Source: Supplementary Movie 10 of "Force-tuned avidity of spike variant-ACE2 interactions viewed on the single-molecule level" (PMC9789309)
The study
The authors combine high-speed atomic force microscopy (AFM), single-molecule force spectroscopy and simulations to study how Spike trimers and their three receptor-binding domains (RBDs) move, and how Spike variants bind the receptor ACE2.

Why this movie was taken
It tests a role for one glycan on Spike. The sample is the purified, soluble Spike ectodomain trimer of the Wuhan-1 strain with the N234Q mutation, which removes the glycan site at N234, made in HEK293-6E cells. Molecules lie on mica in buffer; no cells are filmed. The text indicates that ACE2 is absent here. There is no fluorescent marker: the image is surface topography, and brighter gold presumably means higher. Single panel, with two bright objects in the first frame; the paper does not identify each, so it is unsure whether both are intact trimers. 26 frames, printed clock 0 to 7.170 s (about 0.29 s per frame). Scale bar 20 nm; field about 100 nm wide.

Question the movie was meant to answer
What shape does the N234Q Spike trimer have on the surface, and does that shape change over time?

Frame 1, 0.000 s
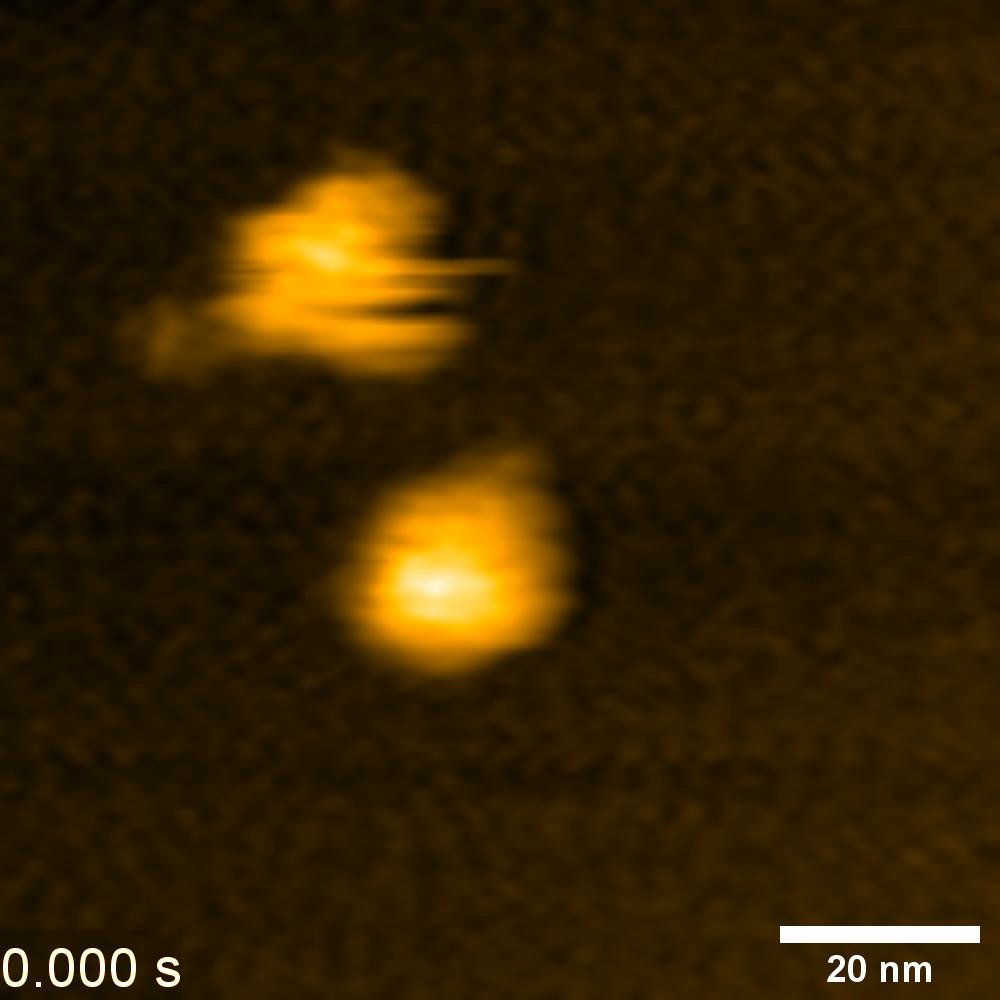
Spike is a trimer whose S1 subunits, each carrying an N-terminal domain and a receptor-binding domain (RBD), cap a central S2 stalk that drives membrane fusion. Each RBD hinges between a "down" position packed against its neighbours and an "up" position that exposes the ACE2-binding surface. In other structural and simulation work, the glycan at N234 fills the space left beneath a raised RBD and props it up, and removing it shifts Spike toward RBD-down and weakens ACE2 binding. Without that glycan and apparently without ACE2, the movie asks whether the trimer stays compact or its domains still move.

At the start, one particle is compact and rounded, about 20 nm across, with a single off-centre summit and a low protrusion on the side facing its neighbour. That size fits one Spike ectodomain broadened by the tip, and the closed outline would suit RBDs packed down, but individual RBDs are not resolved and its orientation on mica is unknown. The second particle is lower and irregular, with a faint extension at one edge. Its opposite edge breaks into streaks along the scan lines, probably a loosely held part moving between line passes, or unstable tip contact. It could be a differently lying, partly opened or damaged trimer.

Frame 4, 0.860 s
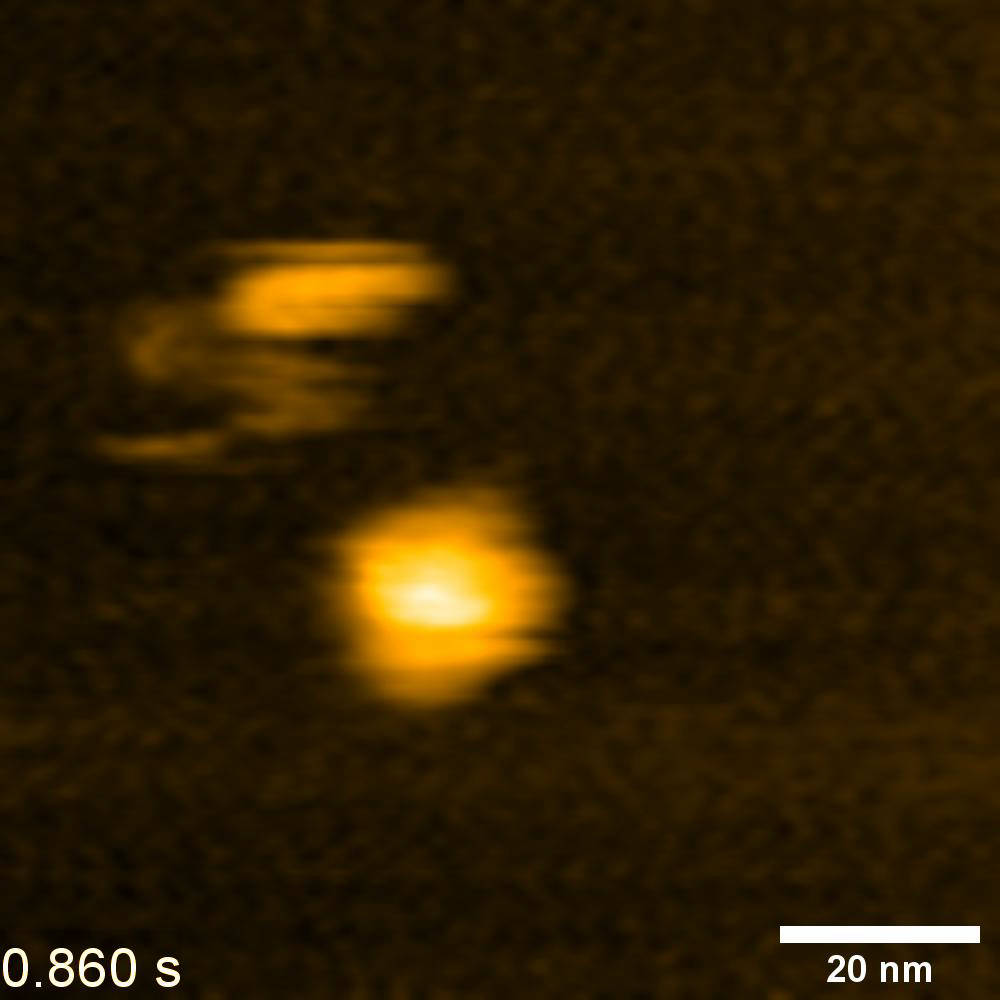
The two particles now behave differently: the compact one holds together, while the irregular one is losing its hold on the mica or coming apart. The irregular particle first shows a distinct arm on its mobile side, then that side becomes low and faint. By 0.860 s its far part is missing and the rest survives as disconnected bands, with low material trailing toward the compact particle. Bands that start and stop abruptly mean it moved while being scanned, so this is not a true snapshot of its shape. The faint extension stays almost in place, so it is probably the attachment point about which the rest swings. Thermal motion and tip pushing could both drive this; RBD opening alone would not explain the loss of so much of the outline.

The compact particle keeps its size, within about 15%, and its single high summit, but the side facing its neighbour changes. Its low protrusion first fills out at 0.287 s, as the summit moves about 3 nm away from it, then shrinks as the summit returns and the outline turns more angular. A small domain shift or a slight roll of the whole trimer would fit. Nothing here shows an RBD rising, which is compatible with RBD-down but does not prove it.

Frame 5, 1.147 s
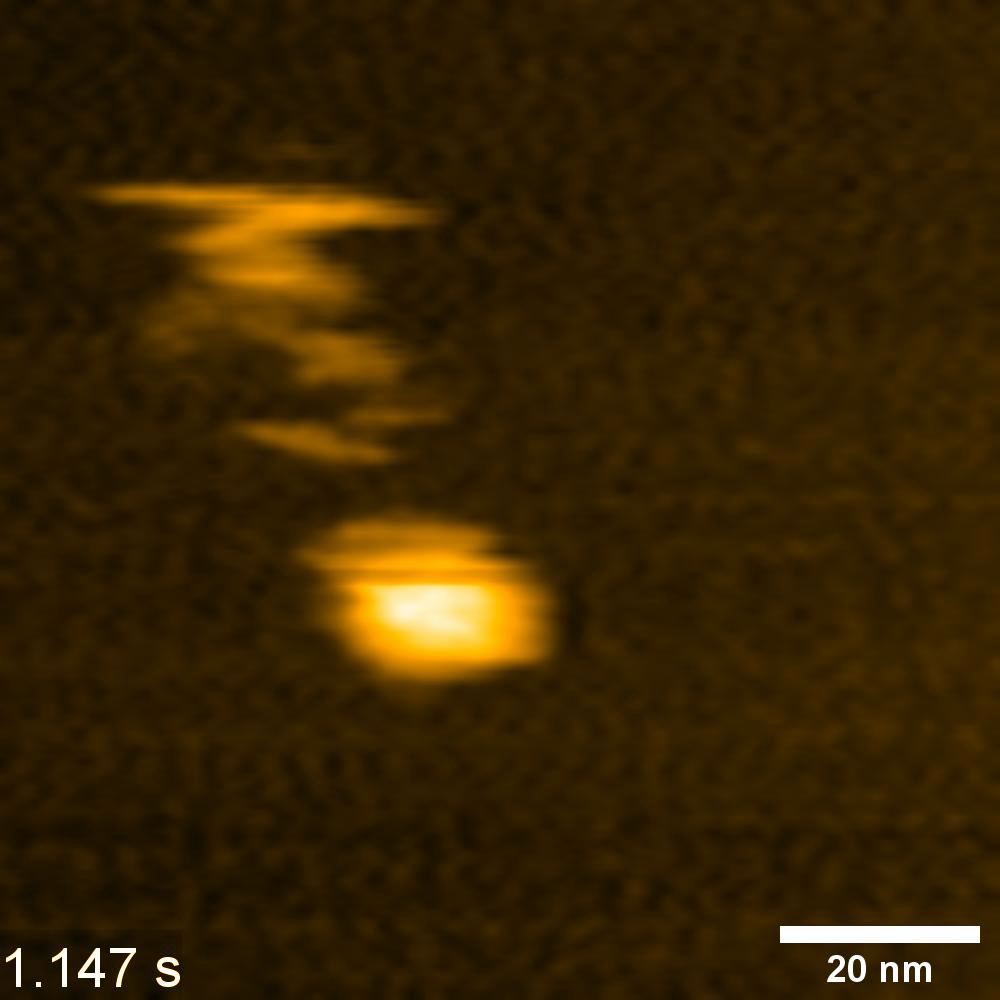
The irregular particle is still tethered and swinging, and the compact trimer now also shifts during a scan. Material reappears on the irregular particle's far side, beyond where it ended at 0.860 s, so the missing part was probably mobile rather than lost, which weakens my earlier suggestion that it was coming apart. Its outline zigzags by roughly 10 nm across neighbouring groups of scan lines. With a whole frame taking 0.29 s, those swings probably last only tens of milliseconds. The faint extension stays near its old place, still fitting a weak anchor. Flexible linkage, loose adsorption and tip pushing cannot be separated here.

The compact particle stays in place, but its height jumps abruptly along one scan line, and the lines on either side of that step do not match. A sudden roll or a domain shift could do this, as could a tip-contact change. Its broader summit is therefore not evidence of an RBD rising.

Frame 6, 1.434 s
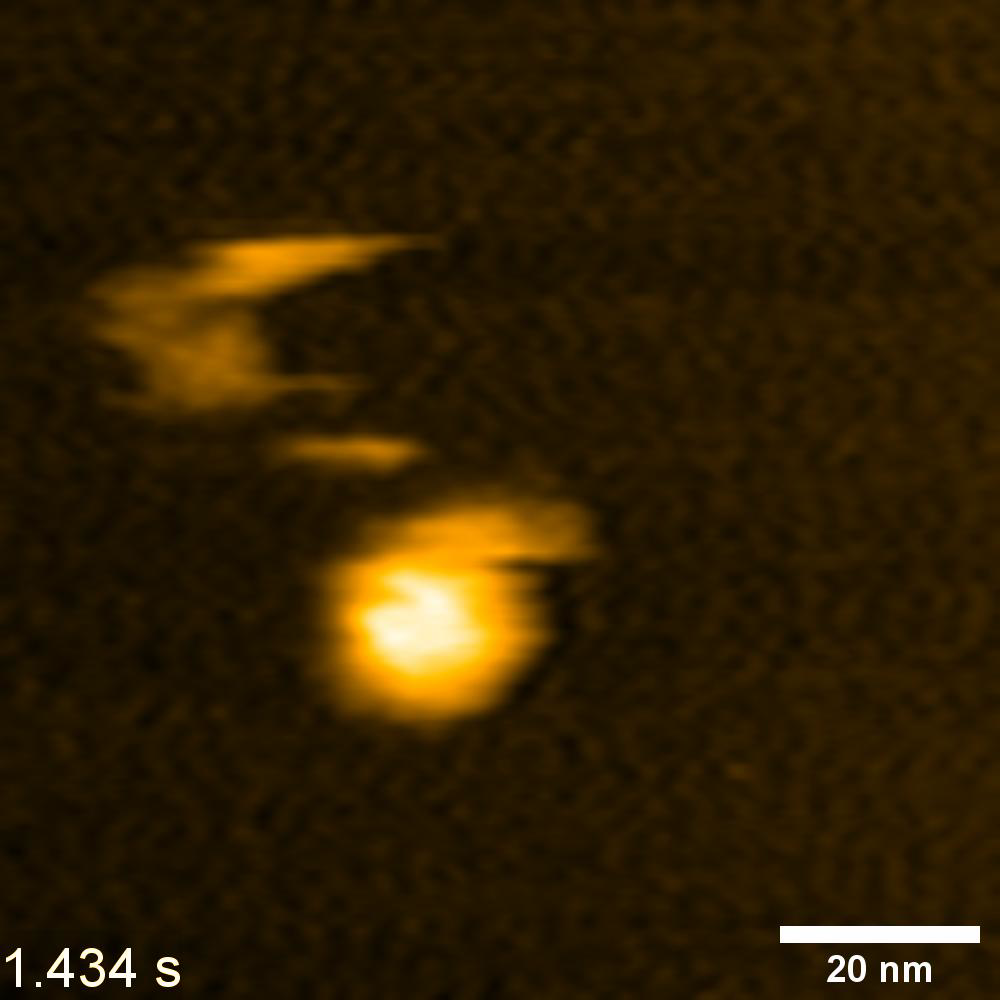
The compact trimer settles back into a whole, rounded body, but a low lobe on the side facing its neighbour now looks mobile. Its high summit is back in nearly the same place without last frame's step, so that jump left no lasting rearrangement; a brief roll or tip-contact change fits best. The lobe reaches about 5 nm past the body's flank, then stops abruptly between scan lines, so it probably moved or was pushed within milliseconds. A flexible RBD or N-terminal domain could reach that far, as could a passing part of the neighbour. Being low and lateral, it is not clear evidence of an RBD rising.

The irregular particle pulls back from its far reach and gathers as a low patch around the faint extension, with its leading edge still slanting as it swings. This supports a weak anchor there. A short isolated band again lies between the particles, either the swinging part caught briefly or a separate loose fragment.

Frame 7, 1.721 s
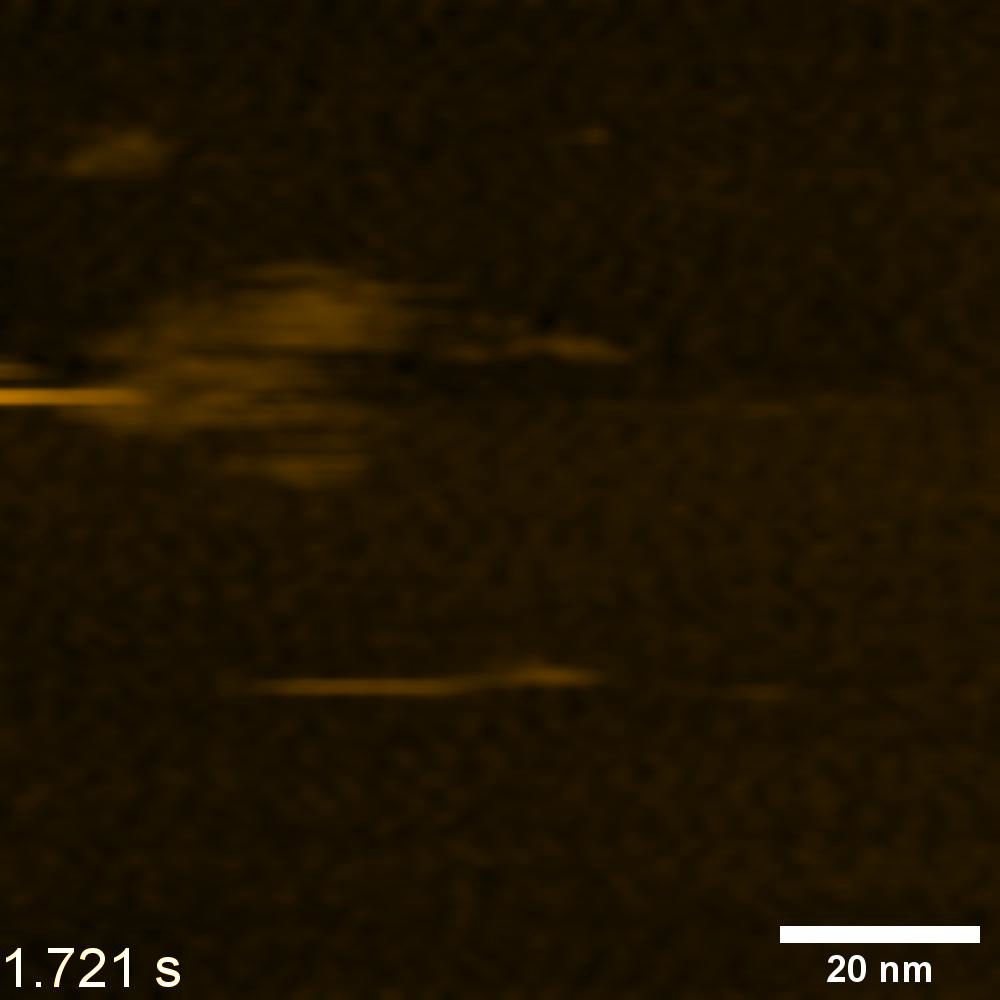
The compact trimer abruptly loses its stable place on the mica. Its tall, rounded body is absent, and only thin streaks cross the part of its former footprint farthest from the neighbour, reaching several nanometres past both old flanks. Something loose was caught there for just a line or two, over a wider range than the settled body had covered. The likeliest reading is that the whole trimer detached or was knocked away by the tip within 0.29 s. Its earlier height jump may have been a sign of weak adsorption, so its hold was looser than its steady outline suggested. RBD opening, or S1 leaving S2, should leave a substantial body behind, and none is seen.

The irregular particle becomes a low, banded smear around its old site, with brief streaks and a small faint patch beyond it. It is probably still partly attached but moving fast, or only residue remains. How much height it really lost is uncertain: the background texture is also about a third weaker in this scan, so the contrast is compressed or the tip tracks less well. Neither shape can now report RBD position.

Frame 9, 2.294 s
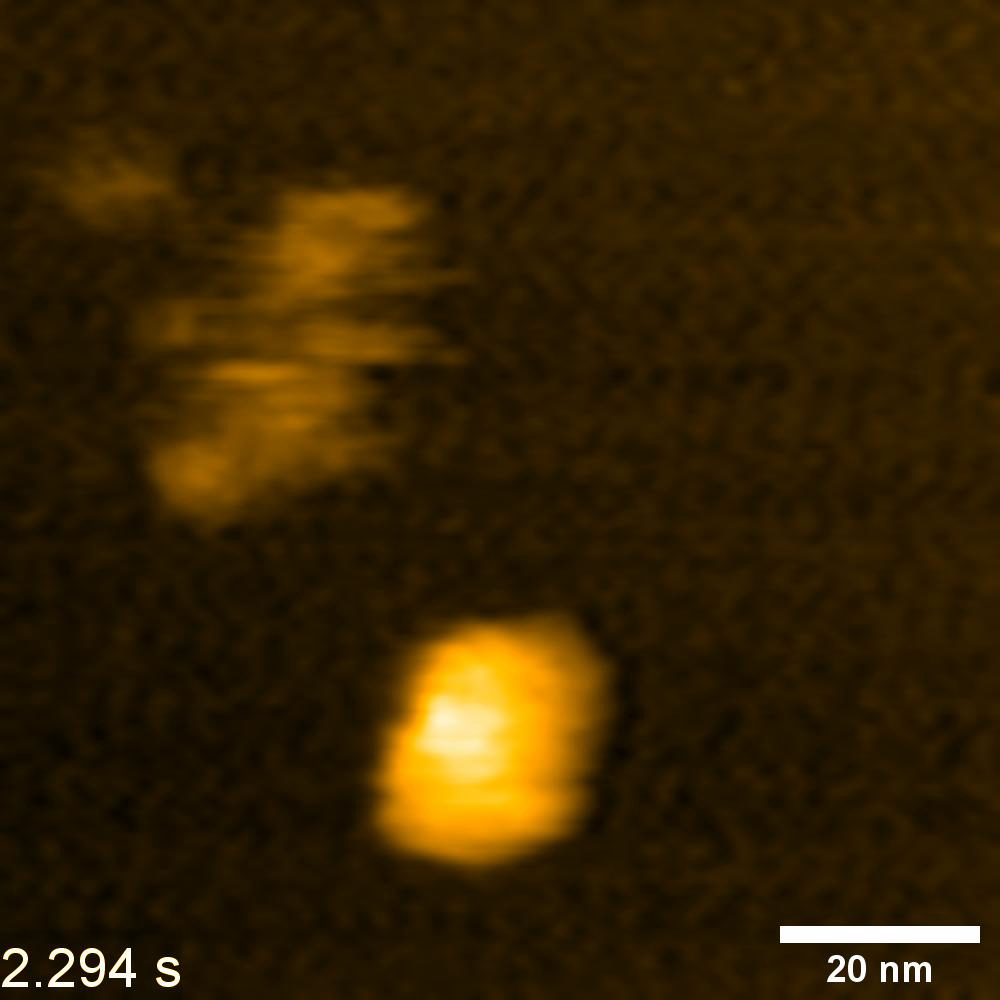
A compact trimer is back, but at a new place: Spike has changed its site on the mica, not merely been missed by the tip. A rounded particle appears at 2.008 s and stays to 2.294 s with its centre about 14-17 nm from the old one, mostly away from the neighbour. Only the edge nearest the neighbour overlaps the earlier streaks. The irregular particle shows no matching shift, so drift of the scanned area does not explain the move. The same trimer most likely came loose, was carried or pushed aside, and readsorbed; its similar size and height fit this, but it was not followed through the gap, so a different Spike landing there cannot be excluded. An abrupt background step at 2.008 s points to unstable tip tracking and makes heights in that scan unreliable.

By 2.294 s Spike is roughly 22 by 24 nm, with one off-centre summit and a lower shoulder. It was rounder, with a low side lobe, one scan earlier, so it probably rolled or shifted domains; a raised RBD cannot be distinguished from a tilt.

The irregular particle spreads into offset bands over about 30 nm, so it is still mobile and probably tethered. It remains lower than before the trimer disappeared. The small faint patch beyond it persists nearby, so it is probably a weakly bound part or fragment.

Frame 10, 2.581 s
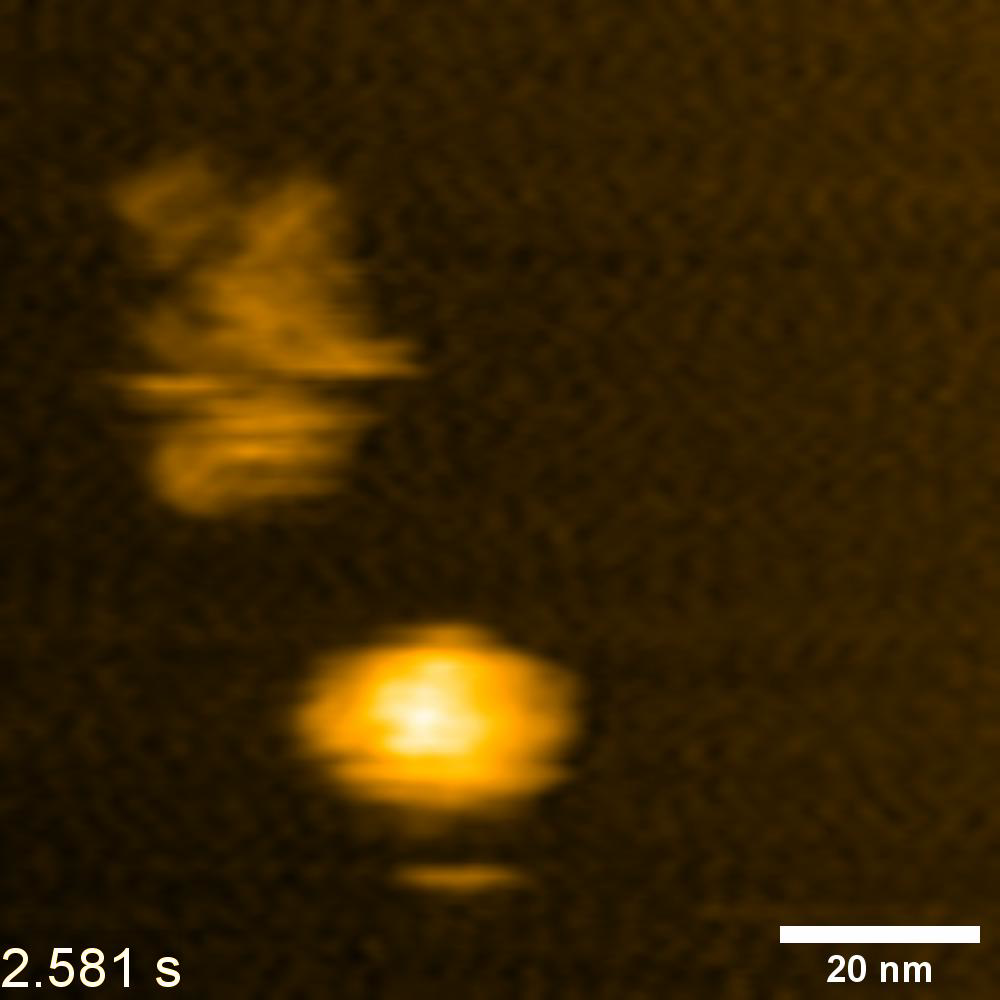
The trimer reorients on the mica as a whole body, without visibly opening or losing mass. At 2.294 s it was longer across the scan lines. It is now about 28 by 20 nm and longer along them, while its footprint area stays similar and its single summit moves only 3-4 nm. A roll or in-plane turn fits best, although a domain spreading sideways, or movement while the tip crossed it, could also stretch one axis and shorten the other. The low projections at its edges are not resolved RBDs, so RBD-up is still not shown.

A thin streak appears several nanometres beyond the body, close to where its far edge lay one scan earlier. Probably the trimer or a flexible part swung back there for a line or two, again pointing to loose adsorption.

The irregular particle still breaks into offset bands, but its upper part and the small faint patch have drawn almost together. This makes the patch more likely a tethered part than a separate fragment.

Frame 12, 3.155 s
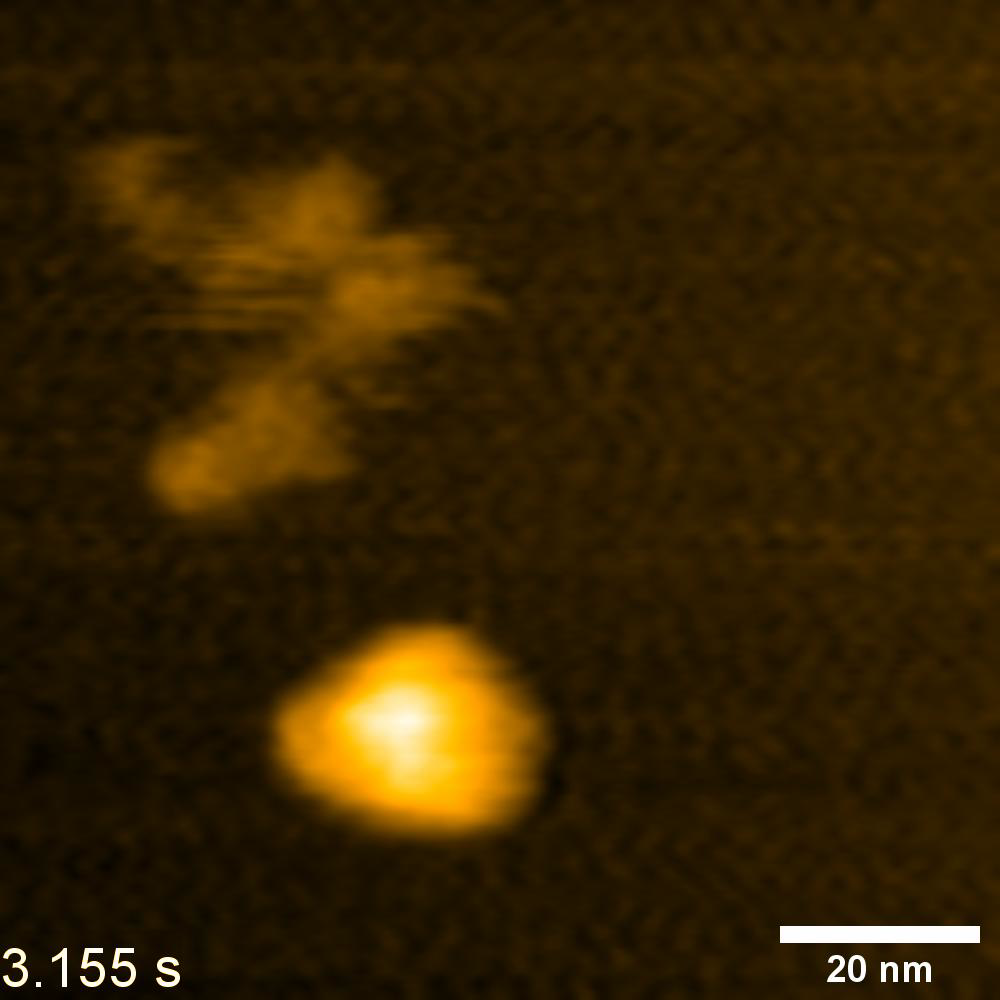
The compact trimer settles into its new orientation, now as a rounded triangle. Its outline first draws into a blunt point on one flank, then smooths to three soft corners about 27 by 21 nm across. These dimensions barely differ from the last note and the stray streak beyond the body has gone, so the reorientation was probably real and the hold on mica is firmer. Three corners would suit a trimer seen near its threefold axis, but a tilted trimer could look similar. The single summit shifts only about 2 nm, and no separate RBD rises from it.

The irregular particle flattens and spreads into a chain of low lobes about 35 nm long. The lobe nearest the trimer holds its place through both scans, suggesting a second anchor, while the middle streaks and then swings outward, joined by a narrow neck. This looks more like a partly opened or damaged Spike, or loosely linked pieces, than normal RBD motion. The small faint patch shifts outward but stays faintly connected, supporting a tether.

